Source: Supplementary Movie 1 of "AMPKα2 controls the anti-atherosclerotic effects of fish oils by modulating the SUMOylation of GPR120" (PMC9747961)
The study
The authors ask why fish oils protect against atherosclerosis in some cases and not others. They use mice and cultured vascular smooth muscle cells (VSMCs) with or without AMPKα2, a subunit of an energy-sensing kinase, and study GPR120, a cell-surface receptor for omega-3 fatty acids such as DHA, a fish oil component.

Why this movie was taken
It is the wild-type case in a set of live recordings of the receptor under DHA; the other movies use AMPKα2-knockout cells. Here, primary VSMCs from wild-type mouse aorta were transfected with GPR120-tGFP. Green is the tagged receptor; no separate membrane or nuclear marker is described. Single panel, several cells in view. The printed clock runs from 0:00:00 to 0:59:30, with 120 frames, so about 30 s apart. Scale bar 10 µm. The exact moment of DHA addition relative to the first frame, and the dose in this movie, are not stated.

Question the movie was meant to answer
Does the distribution of GPR120-tGFP within wild-type cells change during about an hour with DHA, and if so, how?

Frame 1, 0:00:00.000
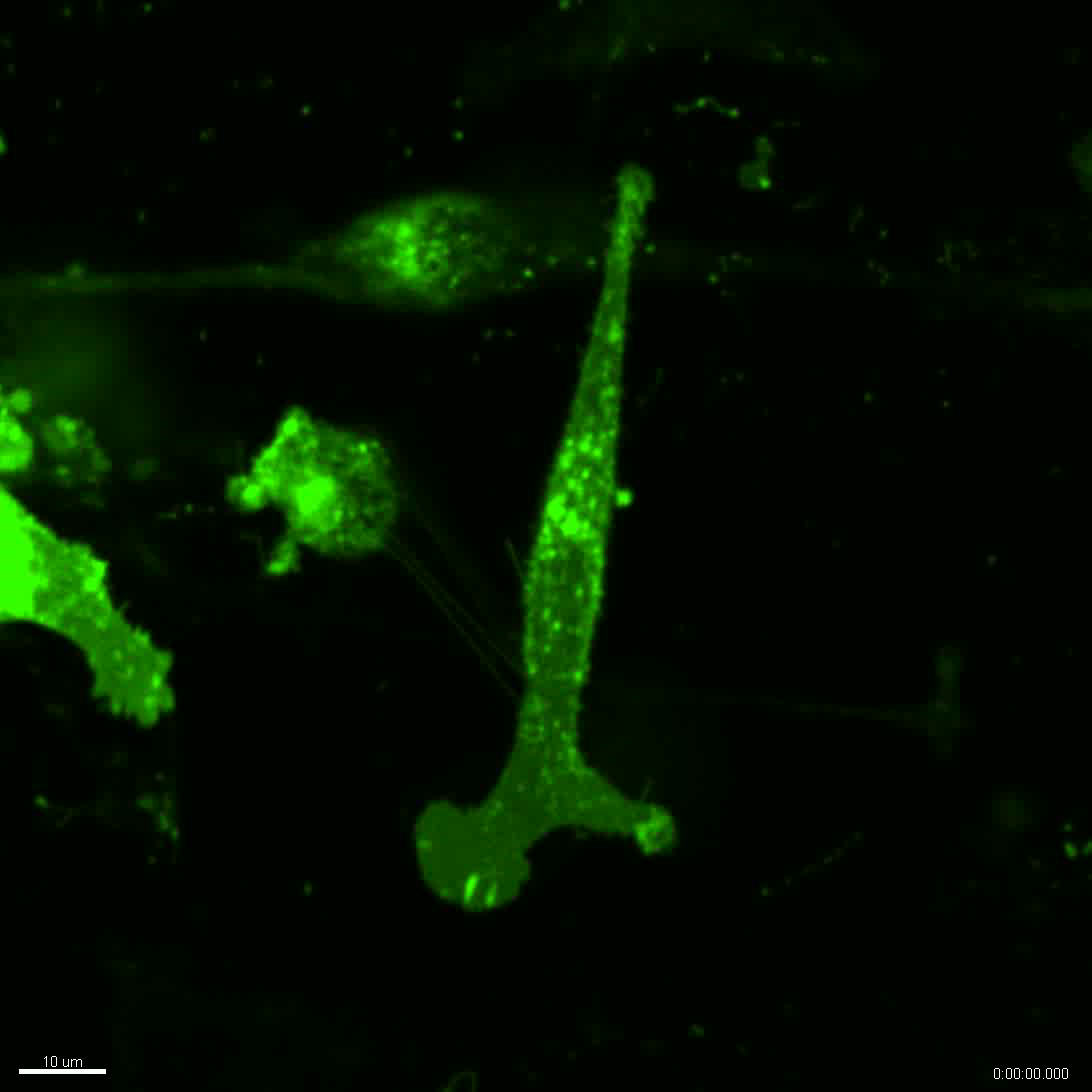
GPR120 is a G-protein-coupled receptor that normally sits at the cell surface, where it senses long-chain omega-3 fatty acids such as DHA. In other cell types, agonist binding activates Gq signalling or recruits β-arrestin-2, which draws receptor into the cell (PMC4100060), from where it may be recycled or degraded. A cell's response therefore depends partly on how much receptor remains at the surface. The experiment asks whether wild-type aortic smooth muscle cells, which have AMPKα2, redistribute GPR120 over an hour with DHA.

At the start, the receptor already occupies more than one pool. The elongated central cell carries smooth GPR120-tGFP signal across its fan-shaped end, and thin fibres beside the rounded neighbour are faintly labelled, both consistent with receptor in plasma membrane. Its mid-body holds many sharp puncta, some lying right across a dimmer zone that is probably the nucleus, so those are probably at or near the basal membrane; the brighter cluster beside that zone may be endosomes, Golgi or newly made receptor in transit. The rounded cell has a compact bright core and knobby protrusions, so it may be poorly spread or stressed. Expression varies widely, as expected after transfection, and the cell at the edge is saturated. Because DHA timing is unknown, these puncta could be baseline traffic or early internalisation.

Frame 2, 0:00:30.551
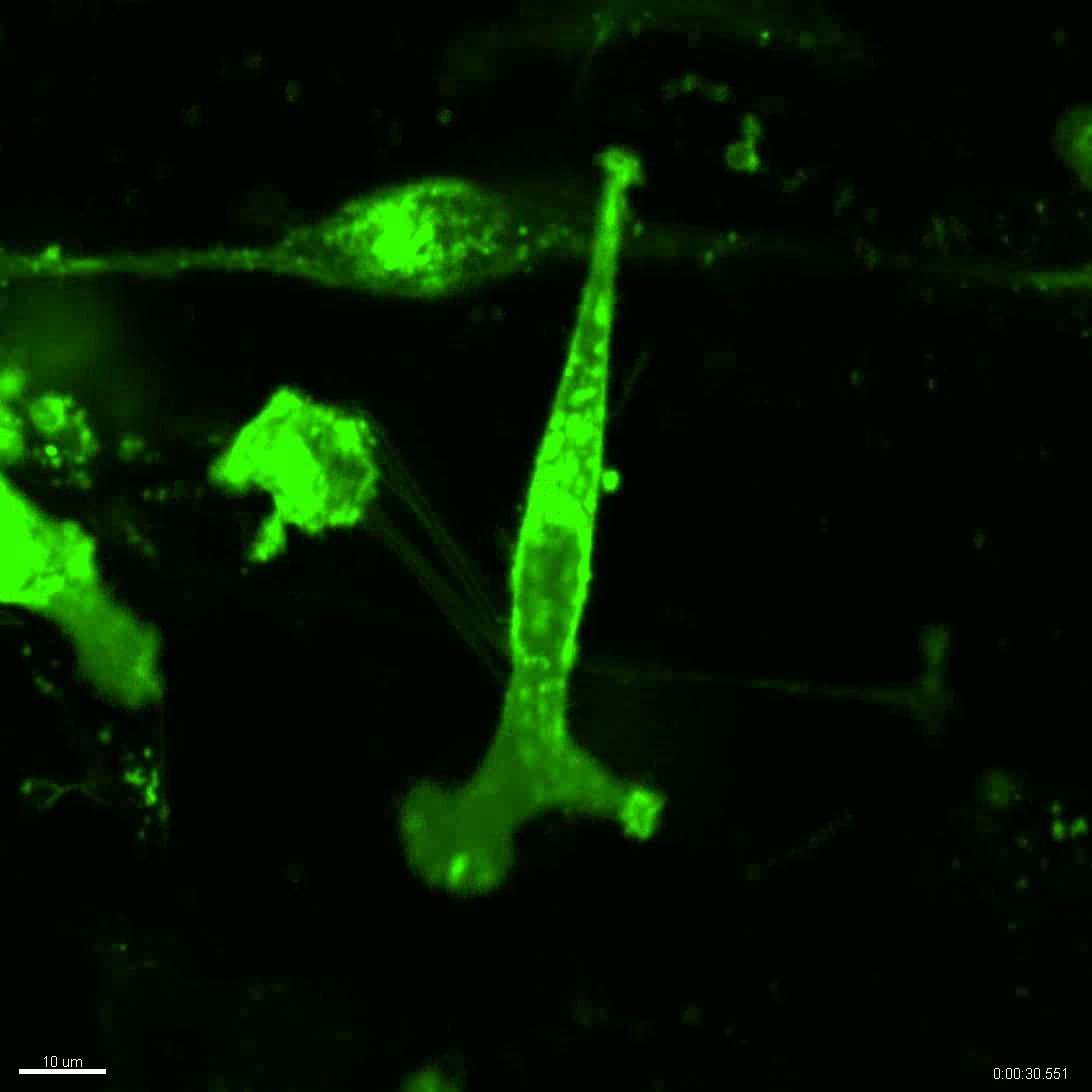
GPR120 probably has not moved between compartments in these 30 seconds. The optical section appears to have risen from near the substrate into the cell bodies, because all the cells change together, the thin fan-shaped end blurs and the whole field shifts. Brightness gained here therefore cannot be read as new receptor or a DHA response.

The deeper view does show where the receptor resides. In the central cell, GPR120-tGFP now lines both flanks as a continuous rim, as expected for plasma membrane seen edge-on, and surrounds a clear oval void that strengthens the earlier reading of a nucleus. Beside it lies a dense, mesh-like pool with dark gaps, probably ER and Golgi carrying overexpressed receptor, perhaps with endosomes. The upper spindle-shaped cell has a similar juxtanuclear mass. The puncta that crossed the nuclear zone have largely dropped out of view, as expected if they lay at or just above the basal membrane. This plane is the better baseline for judging later internalisation.

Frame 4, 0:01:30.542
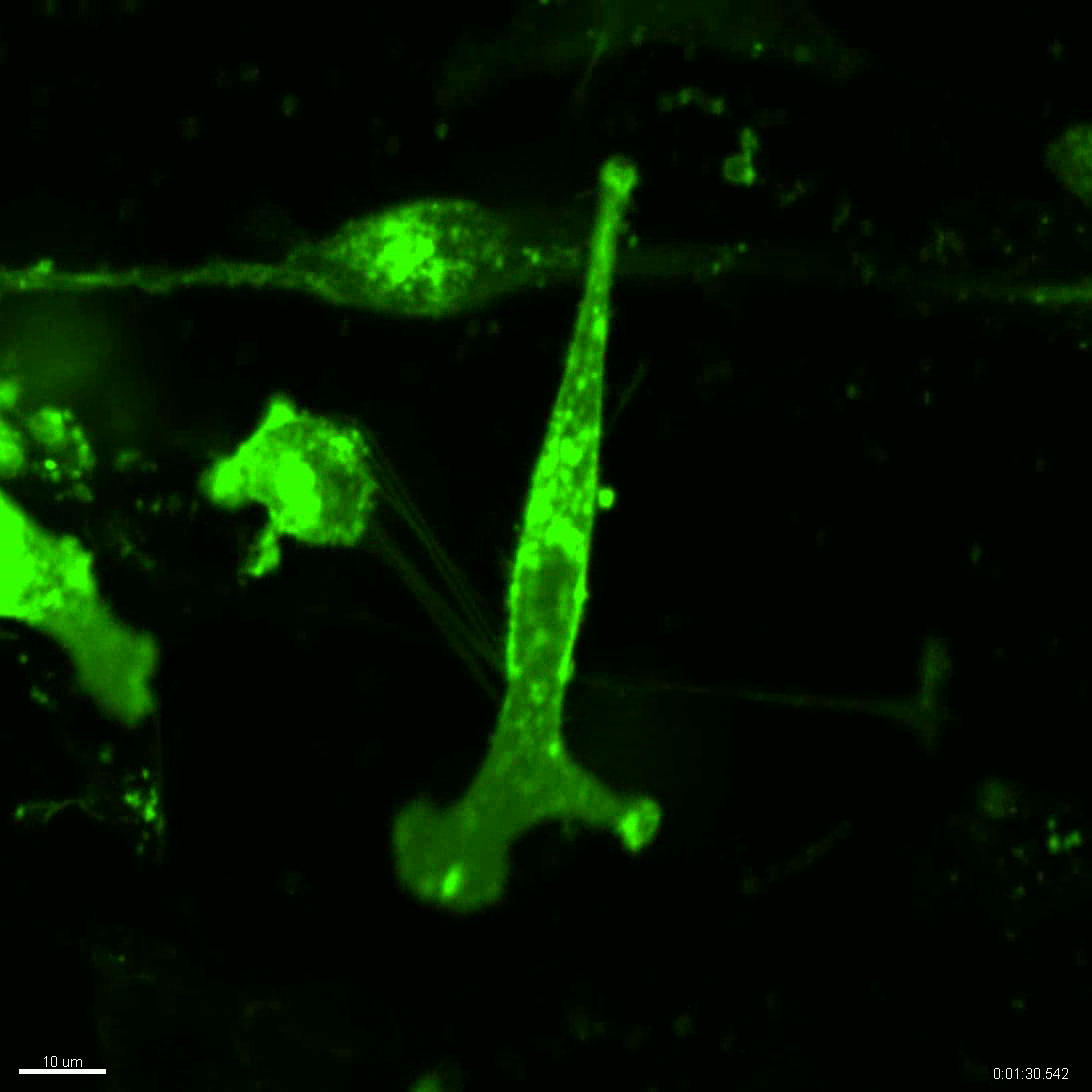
Wild-type cells still hold GPR120 at their surface, with no clear net internalisation over this minute. In the central cell, the receptor-lined rim persists along both flanks of the presumed nucleus. The juxtanuclear pool keeps its position, but its blobs and puncta change arrangement from frame to frame, as do those between the nucleus and the fan-shaped end. That probably reflects mobile endosomes or secretory carriers, although individual vesicles cannot be followed at 30 s sampling.

The dense pools in the upper spindle cell and the rounded cell become smaller and more granular. Receptor could be dispersing from Golgi or ER, but parallel dimming in several cells and a continuing field shift make focal drift or bleaching at least as likely.

The central cell's narrow tip changes from a ragged cap to a compact knob, and its small side foot also changes shape. Local actin-driven membrane remodelling could do this within a minute, without implying a DHA effect.

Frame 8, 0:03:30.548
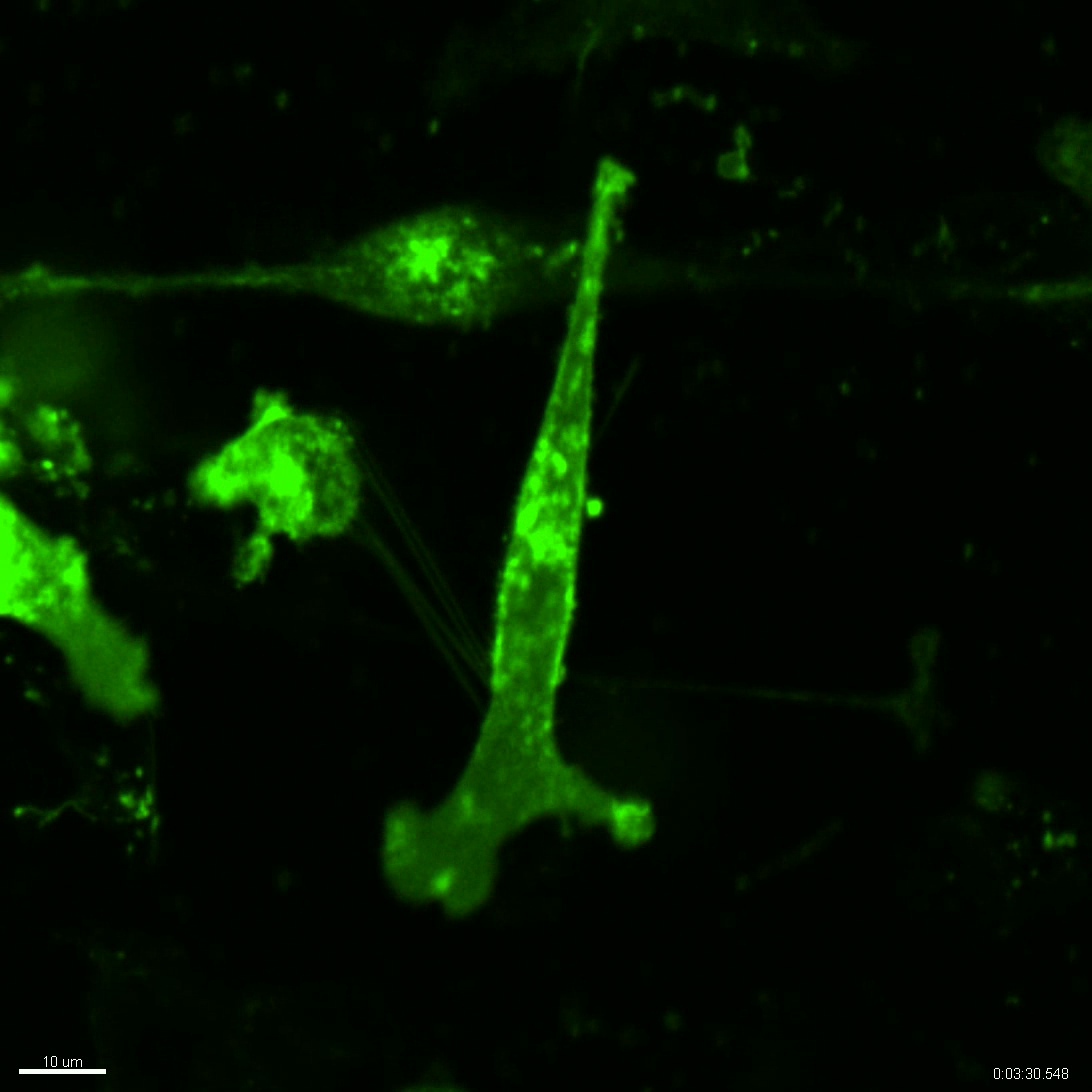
Wild-type cells keep GPR120 at the plasma membrane through these two minutes, and receptor-bearing internal membranes keep reorganising. In the central cell, a continuous GPR120-tGFP rim still follows both flanks, so there is no clear sign of bulk internalisation. Its juxtanuclear pool loosens into fewer, more distinct blobs, probably Golgi elements or large endosomes. The upper spindle cell's pool shrinks progressively to a ragged core with scattered puncta, continuing the earlier trend. Outward vesicle transport could cause this, but generalised dimming leaves bleaching or a focal change possible.

That cell's body and core also shift steadily toward the central cell, about 3 µm relative to nearby debris. The soma may be moving along its long process, although a small tilt in focus across it could contribute.

The central cell's narrow tip flares out again, so its earlier compact knob was a passing shape rather than directed retraction. Its broad end becomes more lobed, as expected of continuing edge remodelling.

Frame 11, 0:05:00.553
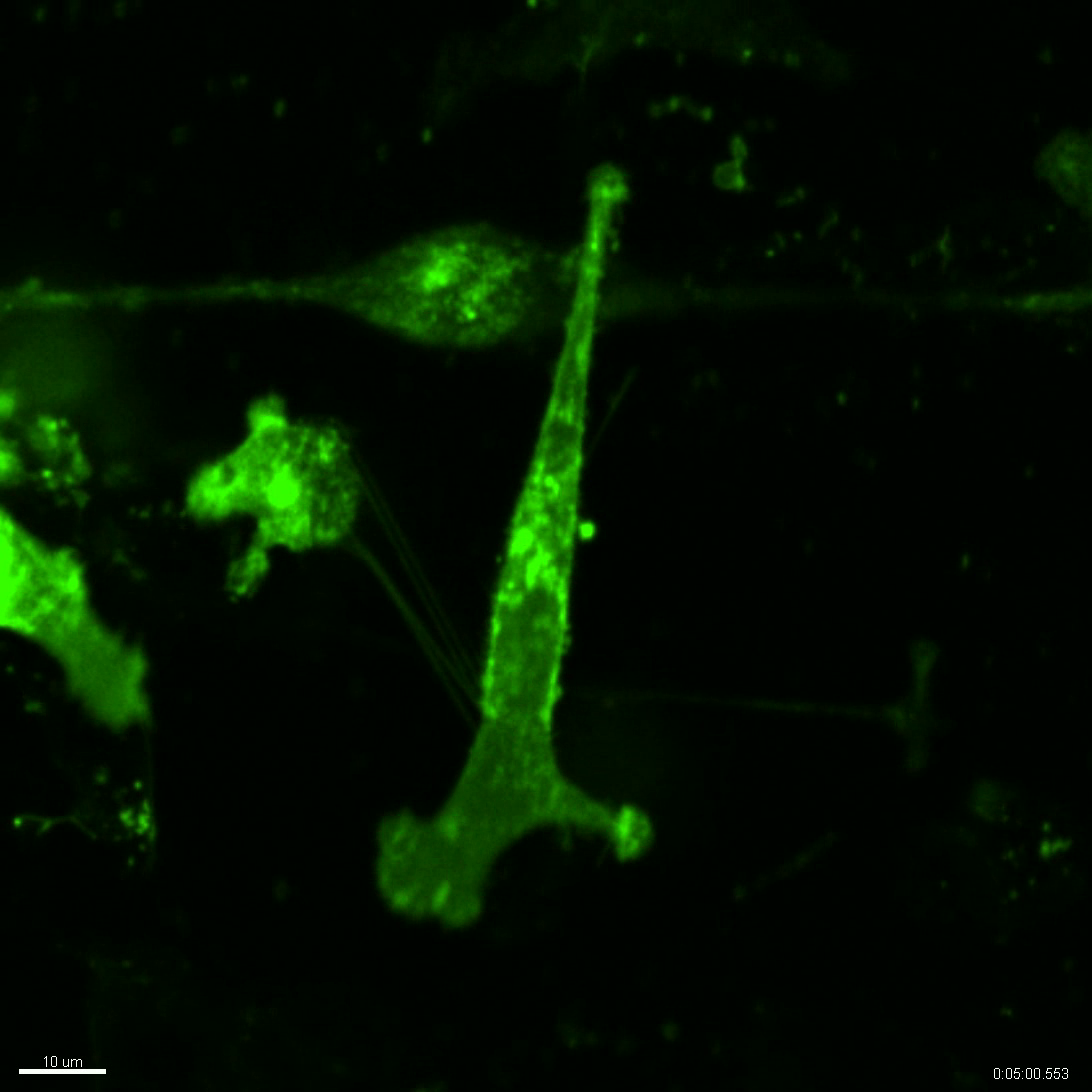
Wild-type cells still keep GPR120 at the plasma membrane while their internal receptor pools become more finely divided. In the central cell, the flank rims persist beside the presumed nucleus, and the juxtanuclear pool separates further into discrete blobs. The upper spindle cell's compact core spreads into dimmer patches and puncta. Receptor may be leaving Golgi-like membranes in vesicles, but a small focal change or bleaching could also contribute, so this isn't clear evidence of endocytosis.

Both cell bodies are also moving. The spindle soma advances another 2–3 µm toward the central cell, which favours real movement along its process over focus tilt. In the central cell, the nucleus, the neighbouring receptor pool and a bead on the flank move together about 1.5 µm toward the broad end, while the tip and side foot keep pace only with the field drift. Actomyosin contraction between attached ends probably moves the body. The narrow tip rounds up again, as expected of fluctuating edge activity.

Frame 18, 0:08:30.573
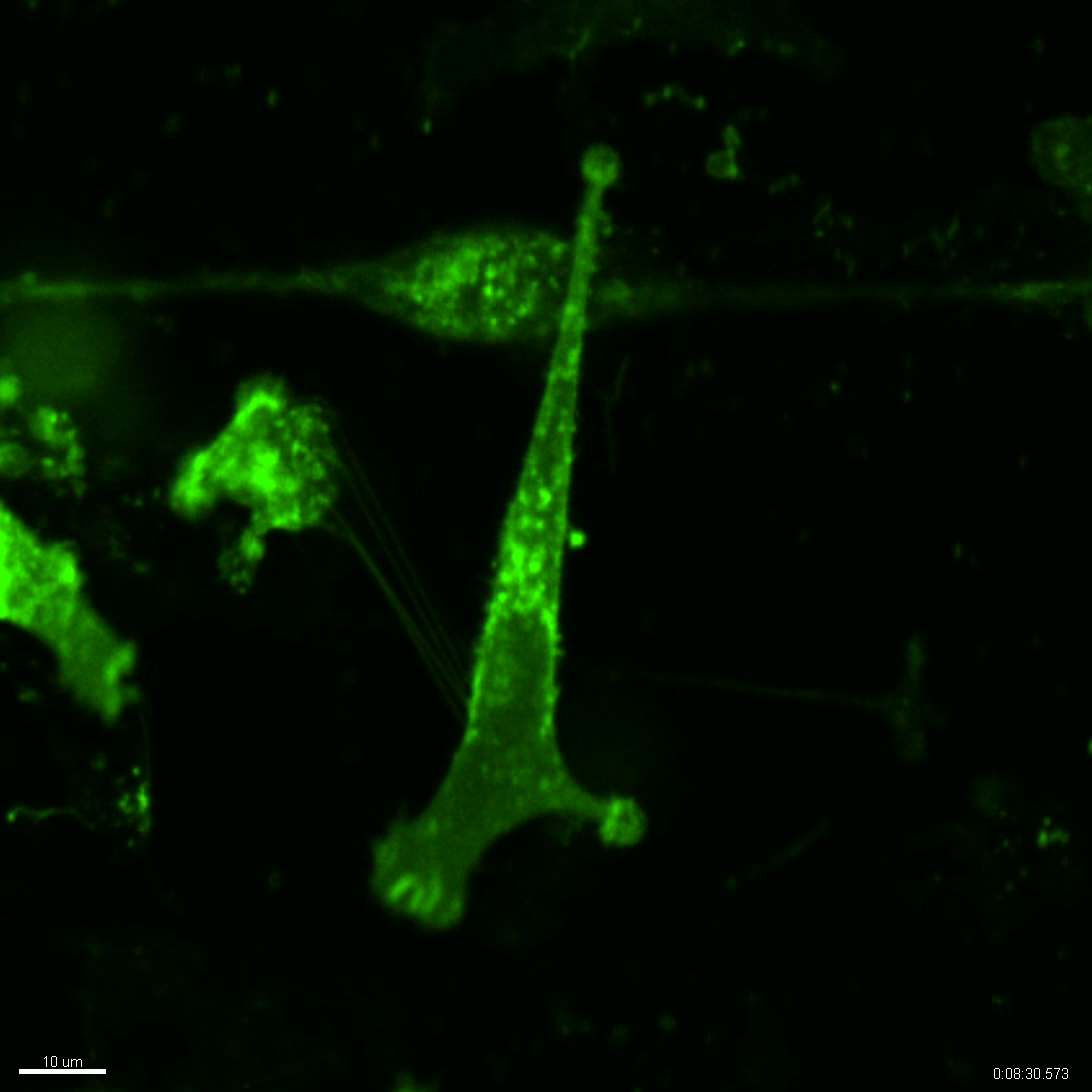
Wild-type cells now hold more of their internal GPR120 in dispersed, vesicle-sized structures while keeping receptor at the surface. The upper spindle cell's compact core has broken up into many puncta across the soma. These stay sharp, so defocus alone is a poor explanation. In the central cell, smaller grains replace much of the coarse juxtanuclear pool, and the rounded cell's bright core also fades into a granular texture. Golgi exit and endosome traffic both fit; the images do not give direction. The central cell's flank rims remain, though more beaded, probably from small membrane folds or surface-associated carriers, so net internalisation is still unproven.

Cell movement continues. After allowing for drift, the spindle soma advances about 3 µm and meets the central cell's thin process, probably passing above or below it. The central cell's nucleus again shifts toward the broad end, where parallel receptor-bearing ridges suggest membrane ruffling or folding, while its opposite tip rounds into a knob on a thinner neck.

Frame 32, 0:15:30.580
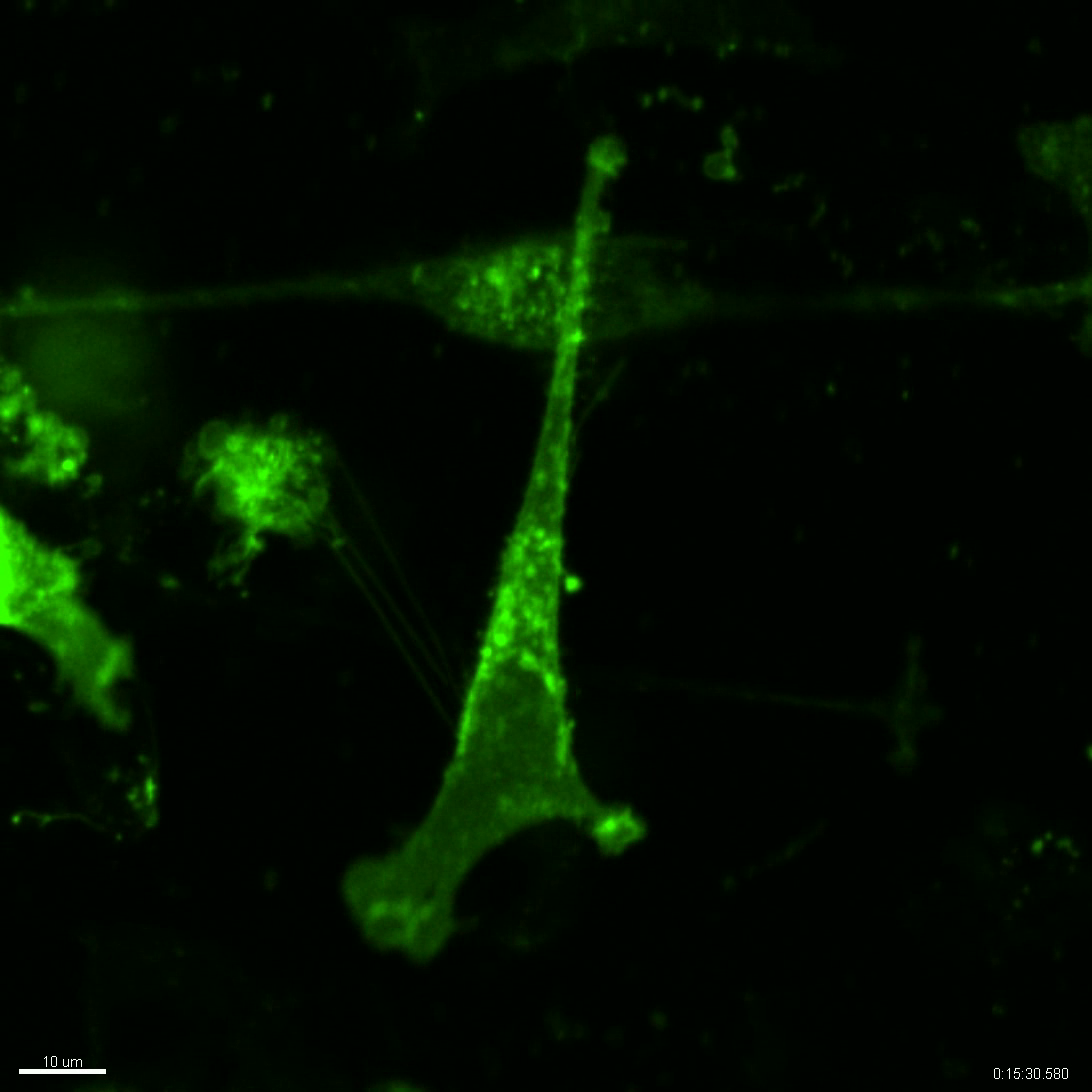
The wild-type cells are reshaping strongly, yet GPR120 still marks their surface, with no clear net shift inward. In the central cell, receptor-lined rims still flank the presumed nucleus. The granular receptor pool stays beside it as both travel about 5 µm toward the broad end, so moving signal here reflects whole-body movement more than receptor transport. The tip and side foot hardly move, the trailing process lengthens, and the broad end advances and loses its ridges, consistent with contractility pulling the body toward a protruding front.

The spindle soma now extends to both sides of that cell's process, confirming that they cross at different heights. Its puncta remain behind a dimmer region that is probably the nucleus.

One of the rounded cell's fibres lets go near the central cell at about 11:30, kinks, and recoils into the rounded cell over the next three minutes, as expected of a retraction fibre released from its attachment. The cell holds its thick lobes until about 13 minutes, then withdraws them within 90 seconds, leaving a ball edged with thin, bleb-like outlines. Detachment or stress with cortical contraction is likely, so its receptor pattern is poor evidence for a DHA response.

